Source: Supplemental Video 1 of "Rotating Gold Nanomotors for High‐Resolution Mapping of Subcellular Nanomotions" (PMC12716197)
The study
The authors hold a single gold nanorod (about 164 × 98 nm) in a circularly polarised 785 nm laser trap above a living human microvascular endothelial cell (HMEC-1). The light spins the rod at kilohertz rates, and changes in rotation frequency are used to read nanometre-scale height movements of the cell surface.

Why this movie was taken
It is one of three videos cited for in-plane tracking of the nanorod at three sites on one untreated cell: one over the nucleus (N1) and two perinuclear (P1, P2). Which site this file shows is not stated; file order might suggest N1, but this is unsure. Single-panel, label-free dark-field camera view, grey scale: brightness is scattered light. The paper describes nanorods as bright scattering points; other light is scattering from the sample. The rotation itself is too fast to see. The legend gives 1000 frames at 5 fps (about 200 s); the file has 1000 frames. No clock or scale bar is visible.

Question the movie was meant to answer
How does the nanorod's lateral position behave over time while it is trapped above this site?

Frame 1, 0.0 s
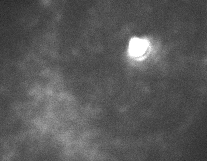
A living human microvascular endothelial cell lies beneath a single gold nanorod, which a circularly polarised laser trap holds just above the cell surface and spins too fast for the camera to see. The cell's upper surface is a membrane coated with glycocalyx and backed by a thin actin cortex, which with the nucleus and cytoplasm forms mechanically distinct layers of endothelium [PMC3972433]. In living cells generally, this surface never rests: thermal energy makes the membrane undulate, while myosin contraction, actin turnover and organelle traffic add active, ATP-driven motion. Over the nucleus, the surface rests on a large, relatively stiff body; around it, the cytoplasm is crowded with mobile organelles. The rod's spin rate reports height changes in that surface, whereas this movie tests how steadily the rod stays put sideways.

At the start the rod gives one intense, saturated scattering spot, far larger than the rod itself because of optical blur and overexposure. It sits over a weakly scattering region, while a mottled, brighter cloud to one side is probably organelle-rich cytoplasm, with vesicles and mitochondria as likely scatterers. A faint curved line already bounds the dim region on the side away from the cloud. That would suit a nuclear edge, though curved cortical actin or thinner cytoplasm remains possible. One frame cannot yet show how far the rod wanders.

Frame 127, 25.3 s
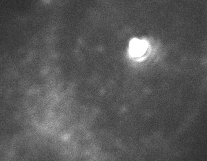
The cell's organelle-rich cytoplasm is rearranging while the rod stays confined in its trap. Over about 25 s, the scattering patches in the upper part of the cloud spread and fade. At its lower edge, a compact scatterer emerges by about 12.6 s, then brightens almost in place. It is probably a vesicle, lysosome or mitochondrial segment rising into focus, though several small organelles could be clustering there. Motor-driven transport and cytoskeletal fluctuations would both remodel cytoplasm on this timescale; the frames cannot separate them, or exclude passive diffusion.

Nearer the rod, a few faint puncta sharpen in the dim region while another keeps its position, so the changes are local rather than a drift of the whole cell. These puncta could be vesicles above or below a nucleus, so the site remains undecided. The rod's scattering spot shifts barely, if at all: the optical trap holds it sideways despite the moving cytoplasm nearby. Saturation hides finer jitter.

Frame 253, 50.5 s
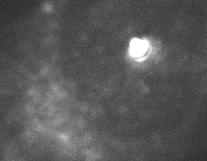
Individual organelles now show different mobility in the same cytoplasm. At the far edge of the organelle-rich region, a compact scatterer, probably a vesicle or lysosome, was partly visible at the start and slipped almost out of view by about 20 s; it now comes back, moving inward from about 27 to 39 s, then holds nearly still until 50.5 s. A short run followed by a pause would fit a motor carrying cargo along a microtubule and then stalling or tethering, but an outward-then-inward path also fits diffusion in a crowded, caged cytoplasm.

The compact scatterer at the cloud's lower edge barely moves throughout, so it is probably anchored or hemmed in by cytoskeleton. Between these two, the cloud breaks into patchier clumps as organelles redistribute or change depth. Several faint puncta nearer the rod dim while one below it becomes more distinct and elongated; this mixed behaviour argues against a simple focus shift.

The rod's scattering spot keeps its place and shape, jittering by only a few per cent of its width, so the trap still outweighs any sideways push from this cell activity.

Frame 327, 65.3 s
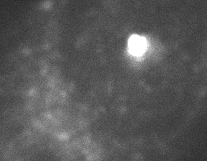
The cell keeps redistributing its organelles, while the rod shows its first clear displacement. Until 64.9 s its scattering spot barely changes; by 65.3 s it has shifted upward by about 15% of its width and lost its lower crescent. The elongated scatterer beneath it, the compact one at the cloud's lower edge and the rest of the cell hold position, so neither cell drift nor a jolt of the stage or camera moved the spot. A push from the surface, a rise or tilt of the rod, or a change in the trap's own aim would all look similar.

Over the same seconds, clumps in the organelle-rich cytoplasm become only slightly crisper, while puncta in the dim region do not change and the far column of scatterers blurs. That mixture favours organelles changing depth separately over one shared focus shift. The vesicle at the far edge only jitters before a small outward step, as expected for caged or tethered cargo. The rod remains trapped.

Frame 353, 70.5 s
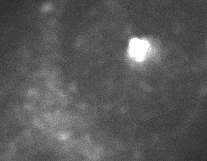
The trap keeps the rod in one place: the upward displacement at 65.3 s was brief. By 65.7 s the scattering spot has dropped back, its lower crescent separates again, and it then only jitters through 70.5 s. Optical traps usually restore a free particle within milliseconds, so a shift visible in a camera frame probably reflects a short-lived push from the surface, a change in rod height or tilt, or a jump in the laser's aim; the cell itself stayed still in that frame, which rules out a moving stage. The crescent also merges with the spot at 67.9 and 70.5 s without a similar jump, so its loss is not a reliable sign of displacement.

The cell's own motion is slower and out of step with the rod. The vesicle at the far edge creeps inward over about 5 s, while the elongated scatterer below the rod and the compact one at the cloud's edge hold position. Puncta in the far column of scatterers blur as one on the rod-facing side of the cloud becomes clearer, consistent with organelles changing depth individually.

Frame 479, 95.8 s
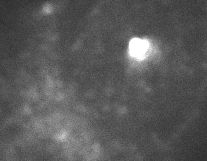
The cell's organelles are mostly jostling in place, while the rod makes two brief excursions in a new direction. At 73.3 s its scattering spot sits about 15% of its width lower and slightly away from the cloud, and at 86.6 s about an eighth lower; each time it is back within 0.4 s and the cell does not move with it. The 65.3 s excursion went upward, so one fixed tether cannot explain all three. From 94.2 to 95.0 s the spot also rides about a twentieth of its width low.

The far-edge vesicle creeps inward until about 91.6 s, then steps partly back, covering only about its own width in 25 s. That is slow for sustained motor transport along microtubules, and better fits tethered cargo or slow deformation of the surrounding cytoskeleton.

In the cloud, one clump near the top emerges by 79.0 s and persists, and the clear rod-facing punctum fades. The compact scatterer at the lower edge stays put but changes shape, so it may be a small cluster or a turning mitochondrion. The curved line beyond the dim region keeps its place while parts of it sharpen and soften. This lasting outline suits a nuclear edge, though stable cortical actin would behave alike.

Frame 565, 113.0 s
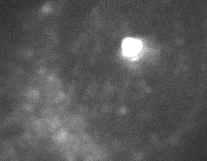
The rod now makes its clearest sideways excursion, after a slower change of resting position. From about 96 to 104 s its scattering spot mostly rides 5 to 10% of its width lower than before, with one flick of a tenth of its width toward the cloud at 101.0 s, then settles back most of the way. A shift lasting seconds is far slower than trap relaxation, so the balance point itself probably moved, through a change in the surface below, in rod height or in laser aim. Then by 113.0 s the spot jumps about a third of its width toward the organelle-rich cytoplasm. The elongated scatterer below the rod and the compact one at the cloud's lower edge stay put, so drift of the whole cell cannot explain it. The faint halo on the rod's far side also largely stays behind, so that glow may come partly from the cell or stationary trap light.

The rod could have been pushed by a local membrane bulge, or briefly caught on the glycocalyx. A change in its height or tilt, or in the laser's aim, could also shift it.

Meanwhile, the far-edge vesicle only jitters. A neighbouring punctum sharpens from about 101.6 to 107.2 s and fades, while a cloud clump at the lower margin dims. Neither clearly coincides with the rod's shift.

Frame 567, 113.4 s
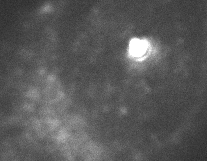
The trap has recovered the rod: within 0.4 s its scattering spot moves back away from the organelle-rich cytoplasm by about a third of its width, roughly reversing the excursion. Lasting adhesion to the membrane is therefore unlikely.

An optical trap normally recentres a free particle within milliseconds. A displacement visible in a camera frame suggests that something briefly held or pushed the rod, perhaps a glycocalyx tether that let go or a fast cortical fluctuation. The quick return weakens my earlier idea of a membrane bulge, at least a slow one. A brief change in the rod's height or tilt, or a laser-pointing jump, could look the same.

The far-edge vesicle, the elongated scatterer below the rod and the compact one at the cloud's lower edge all hold position, so the return was not whole-cell motion. The rod's crescent separates again, but that has not tracked displacement reliably.

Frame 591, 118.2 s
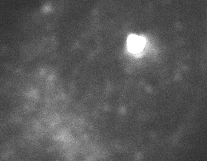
The rod makes another sideways excursion about five seconds after its last recovery, so the trap confines it without pinning it to one point. Its scattering spot jitters, flicks about a tenth of its width toward the organelle-rich cytoplasm at 117.4 s and returns, then by 118.2 s sits about a fifth of its width farther up and an eighth toward the cloud. The direction lies between the upward 65.3 s shift and the cloudward jump at 113.0 s, so repeated pulls by one fixed tether seem less likely. Intermittent contact with a fluctuating cortex or glycocalyx could produce such jumps, as could changes in rod height or laser aim.

The far-edge vesicle and the elongated scatterer below the rod stay nearly still, and much of the rod's halo stays behind, so bulk cell motion does not explain the shift. Meanwhile, faint puncta on the rod's far side become clearer as a rod-facing patch of the cloud dims, probably organelles changing depth. Neither shows a causal link to the rod's jump.

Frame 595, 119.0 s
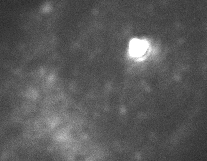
The trap draws the rod back within the next second, so this excursion, like the earlier ones, is transient. It returns in two steps: most of the downward recovery is complete within 0.4 s, while a cloudward offset of about a tenth of the spot's width remains at 118.6 s and is gone by 119.0 s. A weak hold that released would fit the fast first step, and the lingering sideways offset could be slow relaxation, a new brief contact or ordinary jitter. A free rod should recentre far faster, but rod height or laser aim could still mimic these steps.

The far-edge vesicle and the cloud's main clumps hold position, so neither whole-cell movement nor a large cytoplasmic rearrangement carried the rod. Much of the far-side halo also stays behind again, supporting a partly stationary source. The faint elongated scatterer beneath the rod becomes more diffuse, perhaps by changing depth, but it does not share the rod's downward motion.

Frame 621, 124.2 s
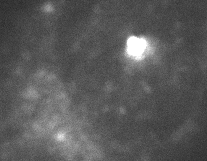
Within the cell's organelle-rich cytoplasm, one organelle, or a tight cluster, comes into focus while some neighbours blur. The compact scatterer in the lower cloud sharpens by 121.6 s and roughly doubles in contrast by 124.2 s, just as the small punctum on the rod's far side fades and the clear rod-facing punctum near the cloud's top melts into haze. Opposite changes within one field favour individual organelles changing depth, but the curved line beyond the dim region also begins to brighten and much of the cell looks slightly crisper, so a small rise or tilt of the cell, or a small focus change, may contribute. The organelles barely move sideways, so this is not obvious long-range transport.

The trap holds the rod near its centre apart from a flick of about a tenth of its width toward the cloud at 121.4 s, reversed by 121.8 s. By 124.2 s the spot has moved about an eighth of its width, cloudward and slightly upward, while the scatterers below it stay put. Both moves share the cloudward bias of the earlier jumps, so a recurring local contact remains possible, as does an uneven trap or wandering laser aim.

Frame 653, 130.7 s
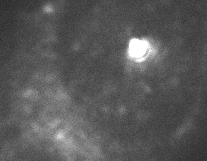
The rod returns from its small shift by 124.6 s, then makes a larger excursion: at 125.5 s its scattering spot sits about a fifth of its width away, up and toward the organelle-rich cytoplasm, and by 125.9 s the trap has recovered it. Size, direction and brevity almost repeat the 118.2 s excursion. The scatterers below it do not share either move, so the cell did not carry it. A recurrent weak surface contact that catches and lets go would fit, although a change in rod height or wandering laser aim remains possible. Afterwards, through 130.7 s, the rod only jitters.

The cell's organelles keep changing in depth more than in position. The compact scatterer in the lower cloud dims slightly from its peak, while a faint punctum between cloud and rod emerges and one below the rod fades. On the opposite side of the dim region from the cloud, one stretch of the curved line reaches its sharpest near 128 s and stays in place. This bright stretch is straighter than the rest, so an actin bundle or elongated mitochondrion may lie along a nuclear edge; the site remains undecided.

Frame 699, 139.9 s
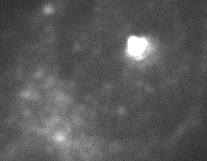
The rod keeps making brief excursions within its trap. Its scattering spot flicks about 14% of its width toward the organelle-rich cytoplasm at 135.5 s, is back by 135.9 s, then at 139.9 s sits about a tenth of its width away, up and cloudward. The far-edge vesicle and the compact punctum below the rod do not follow. Excursions favour this side again, suggesting an uneven restoring force: the sloping cell surface, a recurrent weak contact or an asymmetric trap could each produce it, and wandering laser aim remains possible.

The compact scatterer in the lower cloud dims until about 134 s and recovers by 140 s without leaving its place, so it probably bobs in depth or turns. A punctum near the cloud's top emerges as one below the rod fades, consistent with independent organelle motion. The bright stretch of line opposite the cloud becomes thinner and longer. Its gently curved form suits a nuclear rim somewhat better than a short mitochondrion, but an actin bundle remains plausible.

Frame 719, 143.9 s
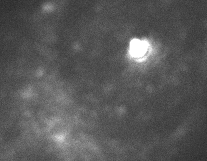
The trap pulls the rod back from its upward, cloudward offset: the scattering spot has lost most of it by 140.3 s and all of it by 140.7 s. It then wobbles up and down by about a twentieth of its width, briefly up at 141.9 s and down again by 143.9 s. The wobble is no larger than the rod's usual jitter over tens of seconds, so it need not mean a contact that lets go and re-forms; changes in rod height or wandering laser aim could also produce it.

The cell does not carry the rod down: the compact punctum below it stays put, while the far-edge vesicle creeps slightly outward by about 141.9 s and blurs, probably by changing depth.

In the cloud, the upper punctum becomes more distinct as neighbouring clumps soften, again favouring separate organelle movements. The bright stretch opposite the cloud varies in sharpness and ends shorter and more diffuse while keeping its place, so it adds little to the choice between nuclear rim and actin.

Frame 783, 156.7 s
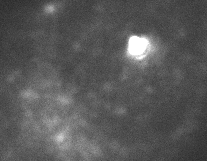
The trap holds the rod steady, within ordinary jitter, through 154.5 s, and then the rod makes another small excursion: at 156.7 s its scattering spot sits about a tenth of its width higher and slightly toward the organelle-rich cytoplasm. The punctum below it stays put, so the cell did not carry it there. The recurrence of this direction fits a favoured weak contact or an uneven trap, with wandering laser aim still possible.

The cell's organelles keep changing depth during the steady phase, without visibly disturbing the rod. The cloud's upper punctum fades as another emerges farther out; both are faintly present at 150.3 s, so this is probably not one organelle travelling. A rod-facing clump sharpens by 154.5 s, while the far-edge vesicle sharpens and steps slightly inward, as tethered cargo might.

The bright stretch opposite the cloud sharpens into a thin, nearly straight line by 148.1 s, then blurs in place, while a fainter curve continues on either side of it. A straight actin bundle lying along a rounder edge, such as the nucleus, would fit both features, but neither is identified.

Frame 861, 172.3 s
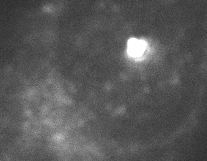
The rod loses its upward offset within 0.4 s, by 157.1 s, and the trap then holds it close to centre apart from two brief flicks of about a tenth of its width: mainly upward at 161.5 s, and toward the organelle-rich cytoplasm without rising at 172.3 s. Cloudward and upward shifts can therefore occur separately, which makes a single fixed contact less likely, though uneven trapping or laser aim could contribute.

Beneath the rod, the curved line around the dim region becomes easier to follow. Its straight, bright stretch opposite the cloud has faded since about 150 s, while its lower part stands out by 172.3 s, so that the whole reads as one long arc. A nuclear edge would fit this smooth, lasting outline better than a single straight actin bundle, although curved cortical actin remains possible. A site over the nucleus is therefore more plausible, but not proven.

Organelles keep moving in depth: a punctum beside the scatterer below the rod sharpens by 167.1 s, another emerges on the rod's far side, and the far-edge vesicle blurs. None visibly disturbs the rod.

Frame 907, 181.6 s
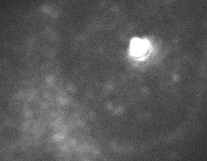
The rod keeps wandering close to its centre, with one larger excursion and no lasting capture by the cell surface. Small flicks of a twentieth to a tenth of its width go in several directions, upward at 173.1 and 174.7 s, downward and cloudward at 177.2 s, upward and cloudward at 179.2 s. At 180.0 s the scattering spot moves about a fifth of its width up and toward the organelle-rich cytoplasm, stretches that way and loses its crescent; it is back by 180.4 s. Movement during the exposure or a change in height or tilt could cause the stretch, so not all of the apparent motion need be sideways, but the direction matches the 118.2 and 125.5 s excursions.

The cell's long arc stays visible around the dim region, with only modest changes in sharpness. A lasting outline fits a nuclear edge or stable, curved cortical actin.

Two adjacent puncta, which were already separate, sharpen below the rod on its cloud-facing side, while the elongated scatterer nearest the rod dims. A punctum on the rod's far side and another at the cloud's upper edge are sharp by 181.6 s as the outer cloud softens, again suggesting individual changes in depth.

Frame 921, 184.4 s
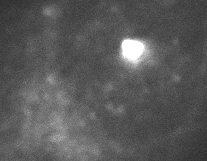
The rod jumps sideways again, matching its largest earlier excursion in size and direction. The trap holds it almost still through 184.0 s; within the next 0.4 s its scattering spot moves about a third of its width toward the organelle-rich cytoplasm and slightly down. The paired puncta below it stay put and much of the far-side halo stays behind, so the cell did not carry it as a whole. This repeat of the 113.0 s jump strengthens the case for a favoured direction, through recurrent surface contact or an uneven trap, although a laser-aim jump remains possible. The spot also changes shape as its crescent merges, so height or tilt may have changed too, or the rod may have moved during the exposure.

Before the jump, the far-edge vesicle becomes rounder and edges inward, and a punctum between the cloud and the pair sharpens by 183.4 s as one below the rod fades. These small depth changes show no clear causal link to the jump.

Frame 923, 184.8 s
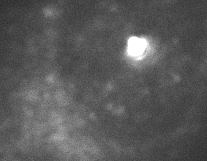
The trap recovers the rod within 0.4 s, so this large excursion, like the one at 113.0 s, is not lasting capture by the cell surface. The rod's scattering spot moves back away from the organelle-rich cytoplasm and upward by about a fifth to a quarter of its width, undoing most of the jump. Something that held or pushed the rod for a fraction of a second and then let go, perhaps a glycocalyx contact or a cortical fluctuation, would fit, but wandering laser aim still could too.

The spot also becomes narrower and its crescent separates again, as it did on the 113.4 s return. A change in the rod's height or tilt may therefore accompany these large jumps, although the crescent has also merged without one.

The paired puncta below the rod and the far-edge vesicle stay put, so the cell did not carry the rod back. A punctum between the pair and the rod becomes slightly more compact, with no clear link to the return.

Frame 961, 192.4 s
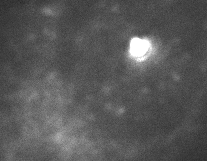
The trap finishes recentring the rod after its large jump, but the rod soon makes a third large excursion toward the organelle-rich cytoplasm. By 186.0 s its scattering spot is back near centre; at 189.2 s it sits about a quarter of its width cloudward and upward, and by 189.6 s it has recovered. The cell beneath does not move with it. Coming five seconds after the last jump and on the same side, it adds to the case for a favoured direction, through recurrent glycocalyx or cortical contact, an uneven trap or laser aim. The crescent stays visible this time, so a shape change is not needed for a jump. Otherwise the rod wanders by about a twentieth of its width.

Beneath the rod, the cell's long arc stays visible around the dim region, and a straighter streak is now seen branching from it on the side away from the cloud. Two overlapping structures, perhaps a nuclear edge and a cortical actin bundle, would fit, but neither is identified.

Organelles still change independently: the cloud's upper punctum and one between rod and pair blur, while the pair's rod-facing member dims less than its neighbour and puncta near the far-edge vesicle emerge. None clearly moves with the rod.

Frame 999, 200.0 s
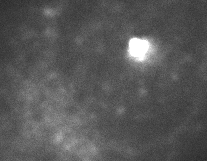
The trap ends the recording with the rod still confined: through 200.0 s its scattering spot only jitters by about a twentieth of its width and finishes close to where it started. Its crescent merges by 200.0 s without a jump, so that shape change alone still says little about sideways motion. Across the movie, small wandering and repeated brief excursions, the largest toward the organelle-rich cytoplasm at 113.0, 184.4 and 189.2 s, all ended in recovery, showing no lasting capture by the cell surface. Intermittent glycocalyx or cortical contact remains possible, but so do changes in rod height or laser aim.

The cell's organelles keep changing depth nearby. The outer member of the pair below the rod fades while its neighbour holds position, supporting two separate vesicles. A punctum closer to the rod broadens and brightens from 198.8 s as another on its cloud-facing side dims; the rod does not visibly respond.

The cell's arc is still visible at 200.0 s in the place it held at the start. A nuclear site remains plausible but unproven, because stable cortical actin could look similar.

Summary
A living endothelial cell moves its surface and organelles through thermal fluctuations and, as known from other work, myosin contraction, actin turnover and motor transport. The laser trap holds the spinning nanorod above this surface, so its position reflects both trap restoring force and any contact with the cell.

The cell remained active with only slow, slight drift of its contents. A vesicle-like scatterer at the far edge slipped almost out of view by about 20 s, returned by 39 s, then mostly jittered and crept. A compact scatterer persisted in the lower cloud while its neighbours sharpened and faded, probably changing depth. A long arc bounded the dim region throughout, with parts of it sharpening and softening.

The rod stayed confined. Brief excursions went upward at 65.3 s and downward at 73.3 and 86.6 s, and it rode slightly low from about 96 to 104 s. Then came larger excursions, all at least partly toward the organelle-rich cytoplasm, at 113.0, 118.2, 125.5, 180.0, 184.4 and 189.2 s. Each was mostly or wholly undone within 0.4 s while the cell beneath stayed still. Whether the cell surface or the trap caused them remains open.

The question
The movie largely answers the question in relative terms. The trap confines the rod laterally for 200 s without lasting escape or capture: its scattering spot nearly coincides at 0.0, 95.8 and 200.0 s. In 95% of frames it stays within a tenth of the spot's width of its centre. Excursions reach about a fifth (118.2, 125.5, 180.0 s), a quarter (189.2 s) and a third (113.0, 184.4 s), and the larger ones favour one direction. The rest of the cell does not jump in those frames, so stage or camera motion is excluded.

Saturation, the missing scale bar and about 500 distinct frames prevent nanometre values and hide fast motion. Height, tilt or laser-aim changes could mimic sideways shifts. The site is unproven, but a nuclear one is plausible: the rod sits inside the arc, whereas Supplemental Video 2 shows a matching arc with its rod over the bright cytoplasm instead.

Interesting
1. The rod's six largest excursions, a fifth of the spot's width or more, all have a component toward the organelle-rich cytoplasm and all come after 112 s. Jumps of that size are rare in Supplemental Videos 2 and 3 (one and none), although small jitter there is similar. A recurrent glycocalyx contact or sloping surface at this site could cause it. Confidence is low, since this is one recording and trap asymmetry or laser aim could also do it. Test: track an unsaturated rod with a fixed reference bead, on and off the cell, before and after enzymatic glycocalyx removal.

2. The cell's arc persists for 200 s in one place, while a straighter stretch along it brightens at about 123 to 150 s and a streak branches from it near the end. A nuclear edge with an actin bundle crossing it would fit. I am confident of persistence, unsure of identity. Test: label DNA, lamin and F-actin while recording focus.

3. Neighbouring organelles sharpen and fade mostly independently with little sideways travel, suggesting caged or tethered organelles moving mainly in depth; a partly shared change near 124 s may be cell height or focus. Confidence is moderate; exchange of different organelles could look similar. In fibroblasts, myosin-II activity raises small-scale vesicle mobility on soft substrates but has little effect on glass [PMC6125338], so substrate matters. Test: track labelled lysosomes and mitochondria in three dimensions, with nocodazole, myosin inhibition or ATP depletion.

